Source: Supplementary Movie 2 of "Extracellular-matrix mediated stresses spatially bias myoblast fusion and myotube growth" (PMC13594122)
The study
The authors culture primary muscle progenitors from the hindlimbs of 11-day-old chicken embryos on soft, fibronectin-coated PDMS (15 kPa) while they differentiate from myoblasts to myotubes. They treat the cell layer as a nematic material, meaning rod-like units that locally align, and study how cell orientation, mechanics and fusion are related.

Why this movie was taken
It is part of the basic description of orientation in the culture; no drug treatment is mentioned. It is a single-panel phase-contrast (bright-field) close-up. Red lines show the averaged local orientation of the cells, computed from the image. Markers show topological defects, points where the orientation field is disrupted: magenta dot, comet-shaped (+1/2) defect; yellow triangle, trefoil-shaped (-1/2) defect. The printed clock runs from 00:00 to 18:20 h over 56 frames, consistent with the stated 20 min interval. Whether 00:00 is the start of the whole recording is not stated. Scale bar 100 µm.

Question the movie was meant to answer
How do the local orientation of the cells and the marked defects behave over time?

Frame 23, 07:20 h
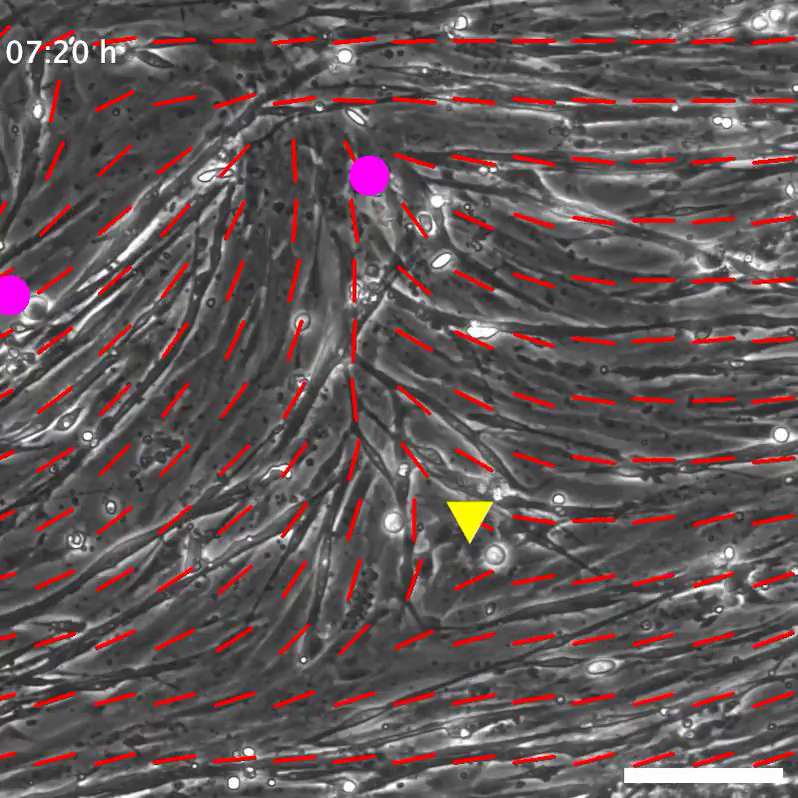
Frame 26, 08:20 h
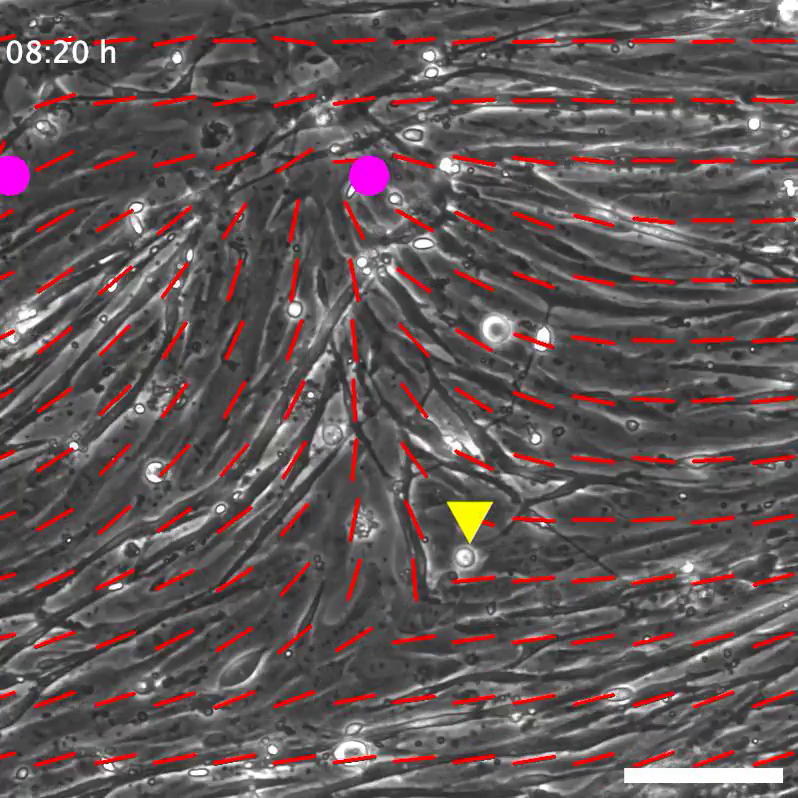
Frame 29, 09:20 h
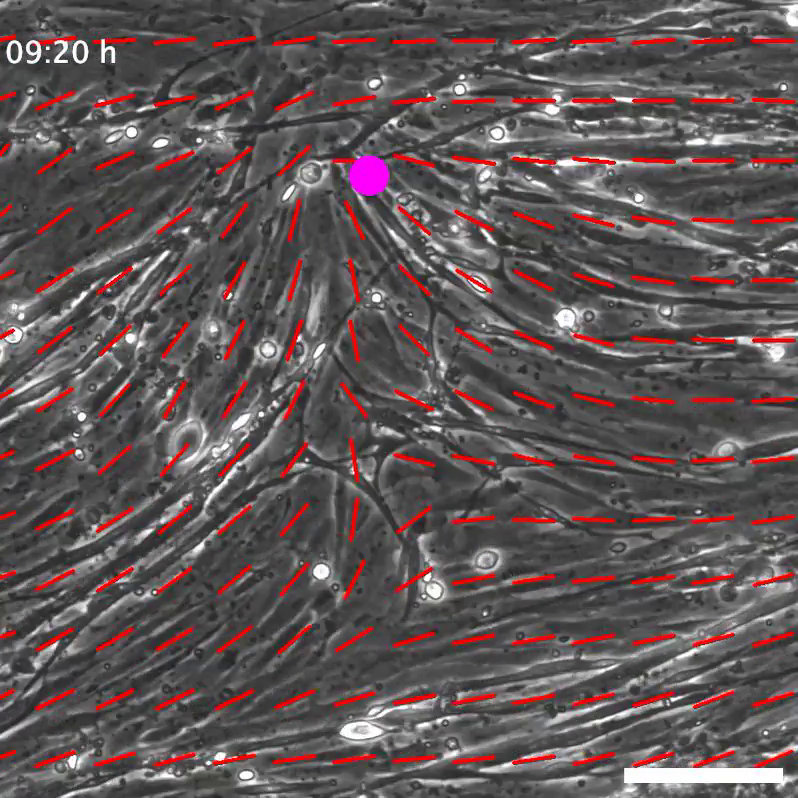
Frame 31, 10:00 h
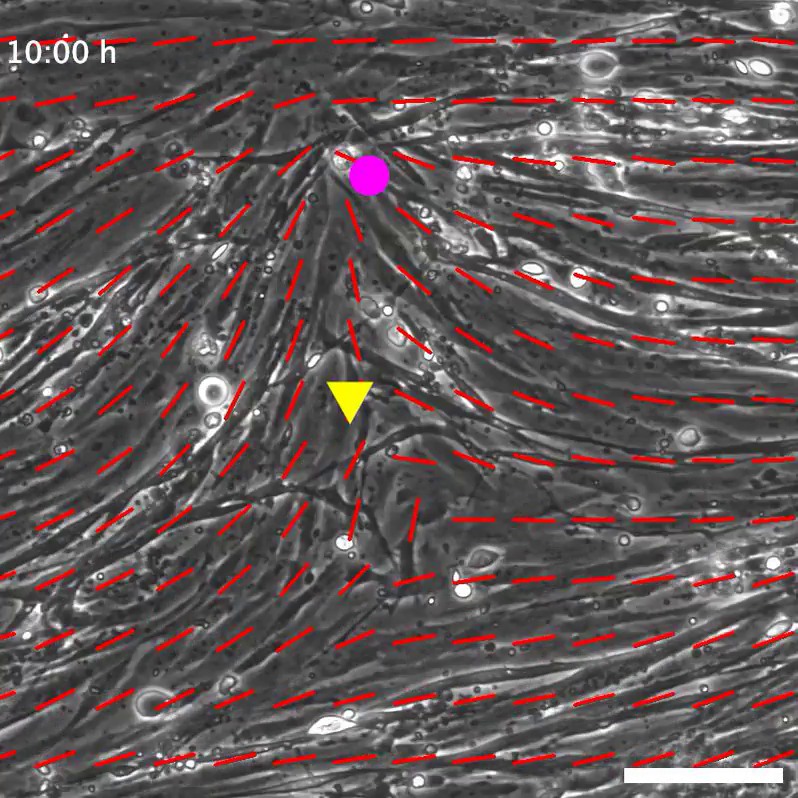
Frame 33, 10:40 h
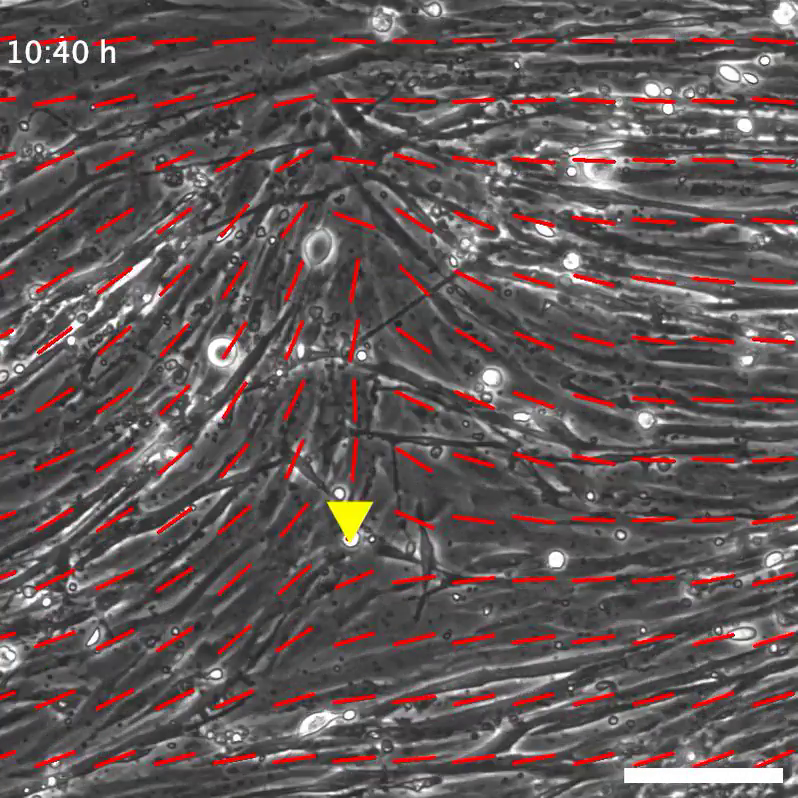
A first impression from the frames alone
The stream behaves like a narrow orientation wall that unwinds when the shorter turn between its flanks switches from lengthwise to crosswise. Seen: across the midline, directions first turn from the left fan through lengthwise to the right flank. At 09:20-10:00, 12:40-13:20 and 15:40-16:00, parts of this lengthwise turn are replaced by a turn through crosswise, often where neighbouring directions meet almost at right angles. Comets and trefoils sit at the ends of the surviving lengthwise pieces. Established: rod-like cells have no head-tail distinction in a nematic average, so two directions can be joined by either of two turns, and a mismatch near 90 degrees leaves them about equal. Inference: the unit that changes may be the wall. As the right flank becomes shallower and the lower band tilts, the crosswise turn becomes the shorter one. The wall then breaks into pieces and finally vanishes. The defect pairs would be by-products of this, with no need for mutual attraction. This could explain why extra pairs open inside the stream and why their separation rises and falls before cancellation.

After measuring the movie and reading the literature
Muscle-cell stream is lost piecemeal between its flanks
In one sheet of young muscle cells, a narrow stream lying across its neighbours is lost piece by piece, with places where the two sides differ most in direction tending to go first, but hours after that difference alone would allow it and with many reversals on the way.

As young muscle cells line up, most of this field comes to lie roughly crosswise, while one stream stays lengthwise between a fan on the left and a shallower flank on the right. A comet marks its top and a trefoil its foot. The paper shows the movie as these two meeting and cancelling.

First, what is missing. No cells were tracked, no matrix was imaged and no flank was imposed, so the cause is untested. This is one stream in one movie.

The observation holds. In the printed direction lines, pieces of the midline change from a turn through lengthwise to a turn through crosswise at the stated times, and all are crosswise from frame 50. An independent field with the overlay masked shows the same.

The interpretation is half right. Where the flanks differ more, the stream goes earlier: over eight neighbouring bands, the flank angle at frame 12 ranks the time of lasting loss at about -0.85. But the angle is not a sharp switch. Of 35 flips, 14 run backwards; forward flips spread from 100 to 146 degrees and bring no change in angle; and lasting loss follows the passage through 90 degrees by about 8-12 hours in mid-stream rows, though by only 2 hours in one row under a stricter measure. A steadily turning profile cannot flip below 90 degrees, so the proposed refutation was nearly safe from failure.

I looked for a better cause in the thinning of the stream. Seven of eight bands thin below 40 um before they go, but a band must narrow before it vanishes, and width predicts loss no better than angle or elapsed time. A synthetic 30 um stream outlasts 90 degrees and breaks into patches from noise alone, which shows this is possible, not that it happens.

Nor is the paper's pair picture excluded. An isolated pair in a uniform field should swing the flank angle from 78 to 165 degrees; it goes from 95 to 118. Yet some frames fit well, and a changing background was not tested. Most extra pairs depend on averaging: mean count falls from 6.0 to 1.2 with smoothing, though a few last several frames.

In Movie 1, 74 percent of 58 vanishing pairs against 41 percent of 121 survivors exceed 90 degrees, not separable from distance; 26 percent vanish at or below it.

Pairwise loss in myoblasts is known, as are competing turns across a mismatch and pairs born from bent alignment. What remains is a modest new case of known physics.

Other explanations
1. Flank angle as trigger (first reader). For: steep rise of crosswise share with D; D ranks the order of loss (rho about -0.85 to -0.92, 8 bands). Against: 14 of 35 flips backwards, no change in D at flips, hours of lag. The proposed refutation (breaks below 90) is weak: a steadily turning profile cannot flip below 90. Trigger 0.15; bias is included in the best explanation.
2. Approach of a +1/2 and -1/2 pair (paper). An isolated pair in a uniform field should take D at +/-150 px from 78 to 165 deg as separation goes from 370 to 37 px (fr 28-48); observed 95 to 118. But agreement is good with the nearest trefoil at fr 32-34 (103 vs 106, 101 vs 109) and at +/-90 px at fr 43-44 (100 vs 100, 103 vs 107), separation is not monotonic (150 px at fr 39, 320 at fr 40), and a pair in a slowly changing chevron background, not tested, could fit. Only the uniform-field version is rejected. Wall tension and pair attraction are two accounts of one elastic energy, so 'no need for attraction' is not testable here. 0.3.
3. Extra pairs come from averaging noise or thin branched cells crossing the stream. For: number falls fivefold with smoothing. Against: a few persist in 5-frame means. About 0.6 for most extra pairs; compatible with the above.

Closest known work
Nearest opened: PMC10019763 (passages), C2C12 myoblasts as a contractile active nematic, motile +1/2 defects annihilating pairwise with -1/2, others stationary. Same: system and loss in pairs. Left as new: only the description of the segment between the pair by flank angle and turn sense, in one stream. PMC3876101 (opened): liquid-crystal theory in which orthogonal boundary directions are joined by rotation or by exchange of order, depending on gap, with a wall seeded at a -1/2 defect. Same: competing ways across a mismatch. Differs: passive, molecular. PMC9637202 (opened): bend-like instability of aligned active nematics at channel walls unbinds defect pairs. Differs: extensile filaments, physical walls. Recalled, not opened: Thampi, Golestanian and Yeomans 2014 (distortion walls formed and removed through defect pairs), probably the closest and only a lead.

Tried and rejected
D>90 as a test: nearly guaranteed by geometry. A jump in D at flips: none in 21. Width as cause of timing: 1 h ahead AUC 0.73 vs D 0.77 vs time 0.84 (5-frame mean), 0.76 vs 0.75 vs 0.77 (single frames); with all three fitted, width has the smallest weight. My earlier statement that the stream's own cells hold it and flank angle does not matter is withdrawn: D ranks loss order better than width. Extra pairs as fixed entities: no. Isolated pair in a uniform field: poor fit overall, good in some frames. Movie 1: joint model intervals include 0 for both turn and distance. One script failed on array size, rerun as a check. Not run: cell tracking, pair in a chevron background, other well-resolved streams, Movie 9.

